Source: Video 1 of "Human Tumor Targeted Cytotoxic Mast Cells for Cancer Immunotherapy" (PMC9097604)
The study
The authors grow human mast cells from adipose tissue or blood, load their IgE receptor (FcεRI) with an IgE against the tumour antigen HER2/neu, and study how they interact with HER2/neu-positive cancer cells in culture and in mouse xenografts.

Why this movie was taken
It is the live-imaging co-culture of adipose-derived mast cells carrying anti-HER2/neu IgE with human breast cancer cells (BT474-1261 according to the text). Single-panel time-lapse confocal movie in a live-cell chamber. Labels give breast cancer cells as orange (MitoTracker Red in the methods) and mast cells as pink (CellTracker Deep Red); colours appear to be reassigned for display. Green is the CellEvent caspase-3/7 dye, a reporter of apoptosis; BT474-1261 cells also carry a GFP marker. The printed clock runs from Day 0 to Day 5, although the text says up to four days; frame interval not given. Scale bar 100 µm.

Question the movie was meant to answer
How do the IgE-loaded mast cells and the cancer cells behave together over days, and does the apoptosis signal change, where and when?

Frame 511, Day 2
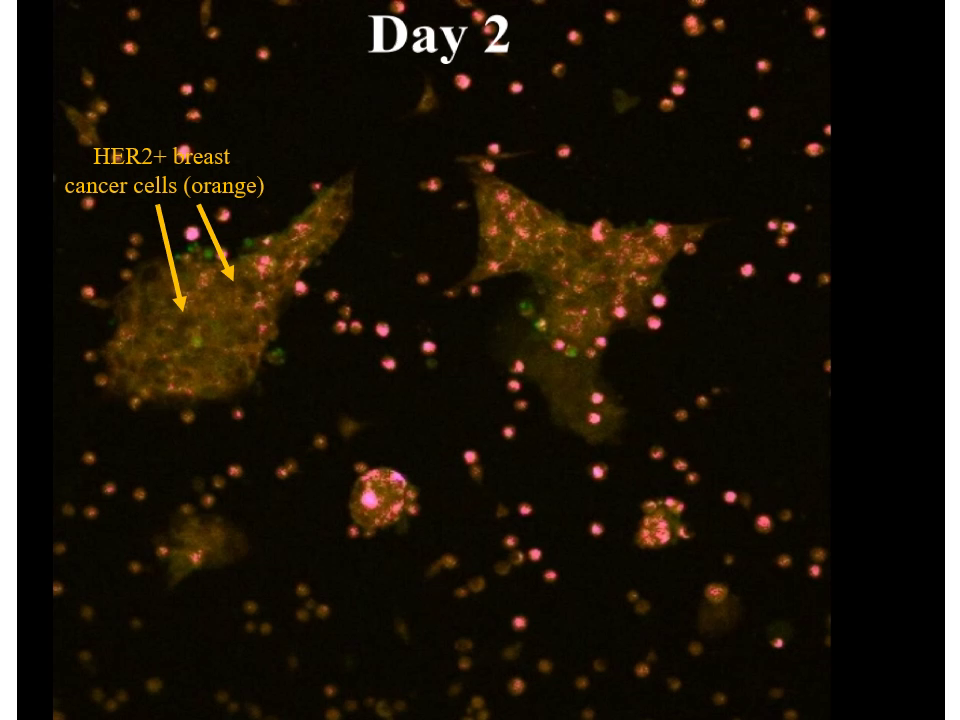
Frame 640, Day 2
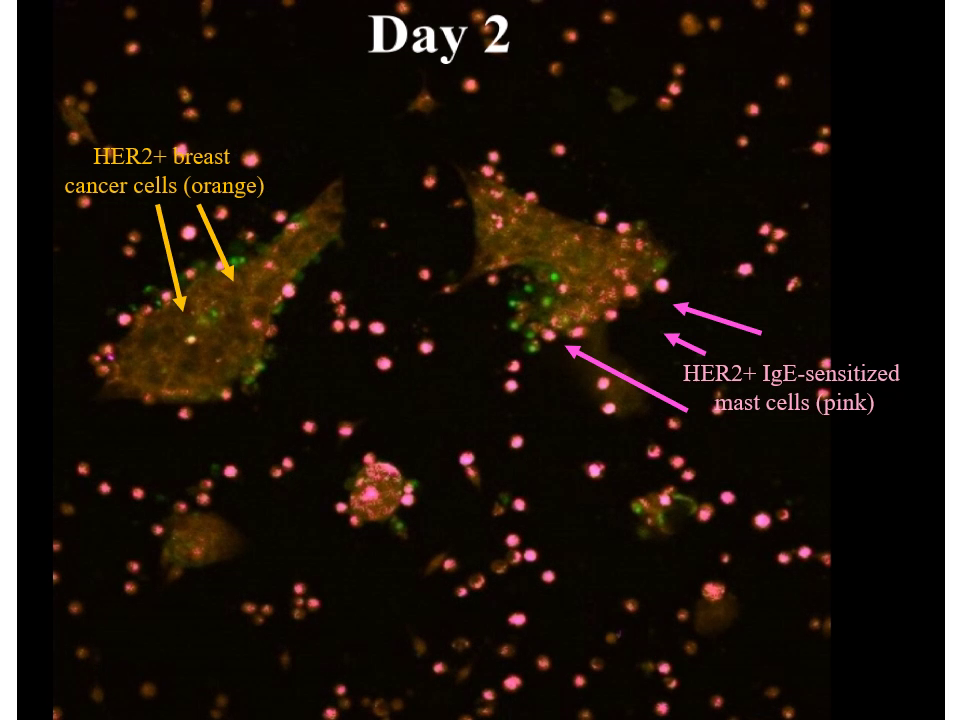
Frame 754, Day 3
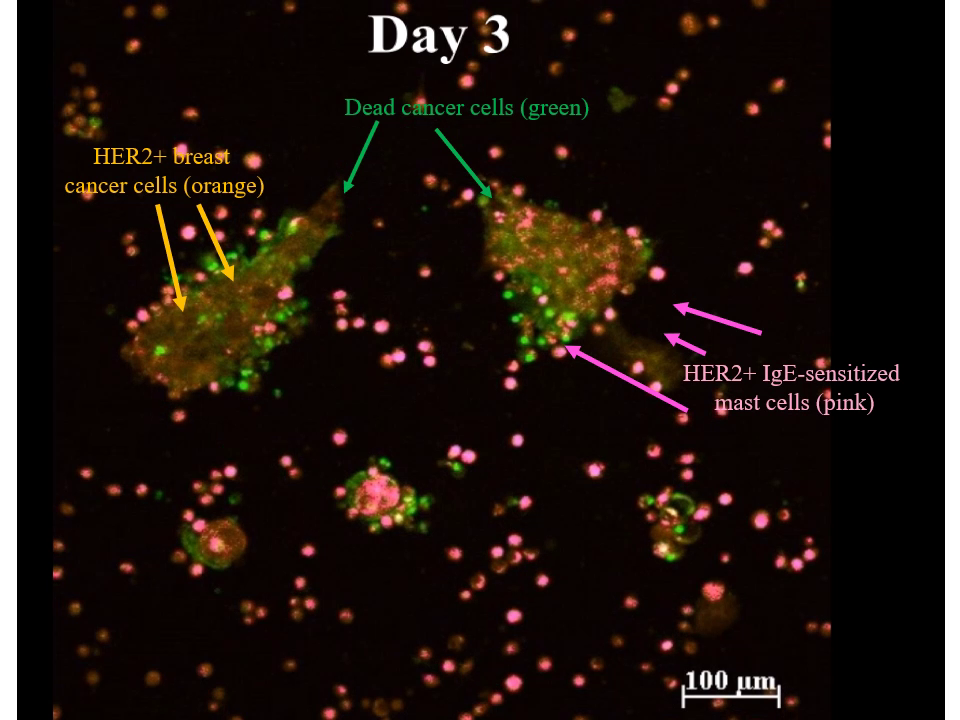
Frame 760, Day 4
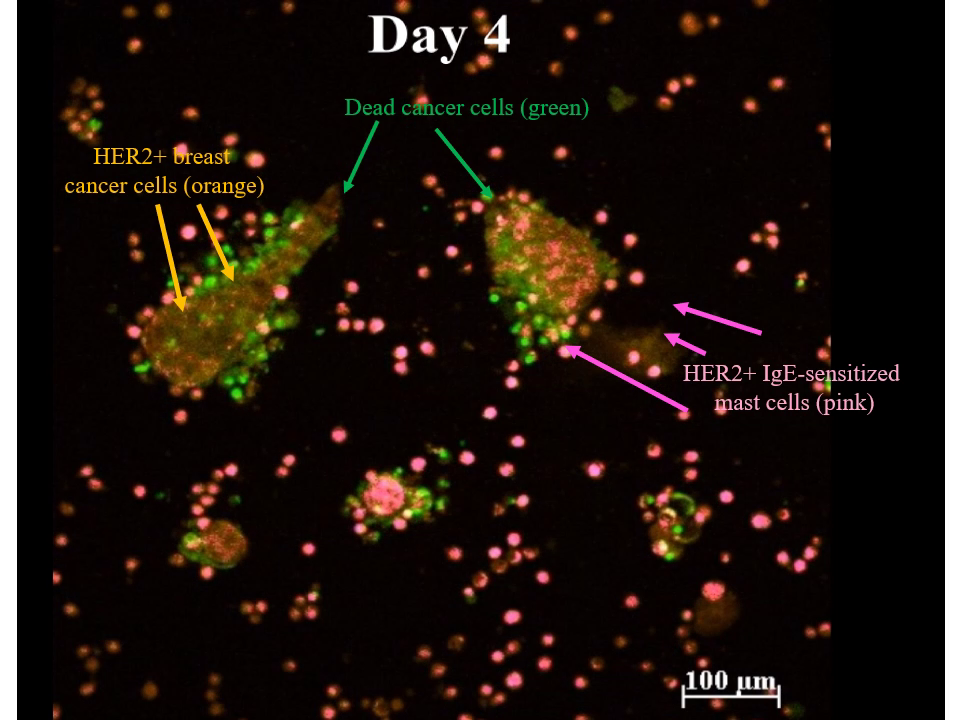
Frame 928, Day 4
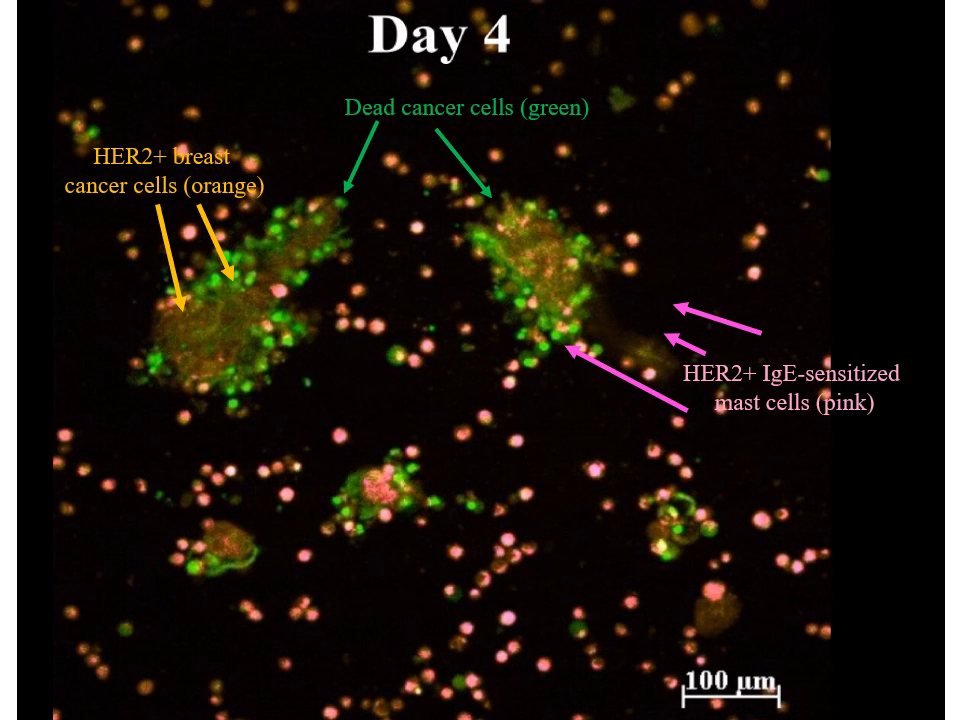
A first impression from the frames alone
Mast cells sit on a flank that stays caspase-poor while the opposite notch flank dies. Seen: from Day 2 to Day 3, round mast-labelled cells line the outer and lower-outer margin of this island, yet compact caspase-3/7 signals collect almost entirely on the notch side and lower tip. The outer flank gains clear signal only during Day 4. Established: an IgE-bridged mast cell should be triggered by dense HER2 wherever they touch. Inference: contact alone does not predict where death starts. Edge geometry, local adhesion, differences in mast cell activation, or soluble mediators trapped in the concave notch may matter more. This bears directly on the movie's question and points away from simple contact killing.

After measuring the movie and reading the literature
First cell deaths do not track visible mast cells
In one patch of cancer cells the first deaths gather on the side with the fewest visible round mast cells, but neither contact killing nor killing at a distance can be told apart in this movie.

No test in this movie can decide whether death here is by contact or by released mediators. That needs a release reporter, separated cultures and raw channels. What can be tested is whether visible mast cells mark where death starts.

In one island they do not. On Day 2 its outer flank had 2.9 round mast-labelled cells per 100 µm and its notch flank 0.2, yet the notch had about eleven times more caspase area; on Day 3 the ratio fell to 2.7. The direction survived all seven analysis settings. Two details of the first report were wrong. Green patches lay beside the arrowed mast cells on the outer flank from about frame 529-541, well before Day 4, and one of those mast cells was left behind as the island shrank.

Counting deaths singly, 4 of 28 new caspase objects up to frame 658, over both large islands, appeared within 15 px of a round mast cell; random rim positions predict 7.5. Over all days it was 14 of 59 against 19. Both give p about 0.10, so there is no attraction and no proven avoidance. Synthetic green spots were detected equally well beside mast cells, so colour overlap is not the cause. The sector test found caspase persistence (rho 0.60 and 0.67), but synthetic contacts were recovered only usually, so modest effects could be missed.

Round cells at the rim may be the wrong thing to count. Late on Day 1 the lobe beside the notch carried the most diffuse mast label, about twice the outer arm, and the first death arose from its corner. This partly meets the first reader's own refutation test. But label did not predict death in the left island, and in the right only Day 2 label against Day 3 death stood out. Earlier delivery, by contact or by deposited granules, is thus a plausible but untested cause. Trapping in the notch was not tested.

The paper's Fig. 3B appears to print this island with the asymmetry visible but unremarked. The text instead reports apoptotic bodies first at contact points, at higher magnification. Figures 1, 2, 4 and 7 add no spatial analysis. The same group showed that mast cell supernatant alone kills HER2-positive cells, partly through TNF, so death without visible contact is expected. Video 2 could not test the pattern. This is a small, single-movie case of a known kind.

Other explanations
1. Earlier direct contact inside the lobe, with the surviving round rim cells simply inactive (about 30%). For: label peaks in the lobe before death; the paper describes penetration and granule spreading (Fig. 3D) and apoptotic bodies first at contact points (Fig. 3H). Against: same failure of label to predict death in the left island. Not separable from the favoured reading.
2. Corner geometry, retraction or detachment (about 15%). For: the island shrinks and the first death is at a pointed corner. Against: the outer horn retracts too with little caspase; the island with non-specific IgE rounds up with little green (Fig. 3A). Curvature was not measured.
3. Green objects that are dying mast cells without label, or GFP in thin cancer cell edges (about 10%). For: a dim green film precedes compact signal. Against: the first compact green object arises from the lobe corner itself.
4. Overlay or mast colour hiding outer-flank death: excluded for sideways overlap in the image by synthetic spots and masked arrows; depth overlap and focus not excluded.

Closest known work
PMC6387946 (opened; same laboratory, 2019) is nearest: cell-free supernatant of activated adipose mast cells raises caspase-3/7 in SK-BR-3 by day 4, and anti-TNF reduces death. Same: mast cell type, HER2 targets, time scale. Differs: other cell line, no spatial map. Left as new: only the lack of match between round mast cells and first deaths in two islands, and one flank contrast.
PMC9220880 (opened): nanotube contacts pass tryptase and TNF into BT-474; supports contact delivery.
PMC11967296 (opened): HER2-directed T cells kill HER2-negative clusters fully at 200 µm and not significantly at 300 µm, through IFNγ and TNF; TNF alone was weak on HER2-negative cells, which counts against TNF acting alone.
PMC8410835 (opened): most single T cell contacts fail to kill; hits add up.
PMC10912784 (abstract only): colony-edge cells respond more to interferon.

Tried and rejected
Rim sector correlations: all near zero, except left island Day 3 count against same-day caspase (rho -0.48, every rotation higher), possibly dye loss or chance among many tests. Nearest-neighbour distances: mostly null; the left island is weakly closer at frames 571 and 670 (p 0.08, 0.07), the right weakly farther at 670 (p 0.03), uncorrected; synthetic contact spots gave p 0.000-0.131, so power is limited. Diffuse label as predictor: failed in the left island. Significant avoidance of mast cells: not shown (p about 0.10, a check, and objects are not independent). Notch trapping and curvature: not measured. Real onset times: frame interval unknown, frames repeated.

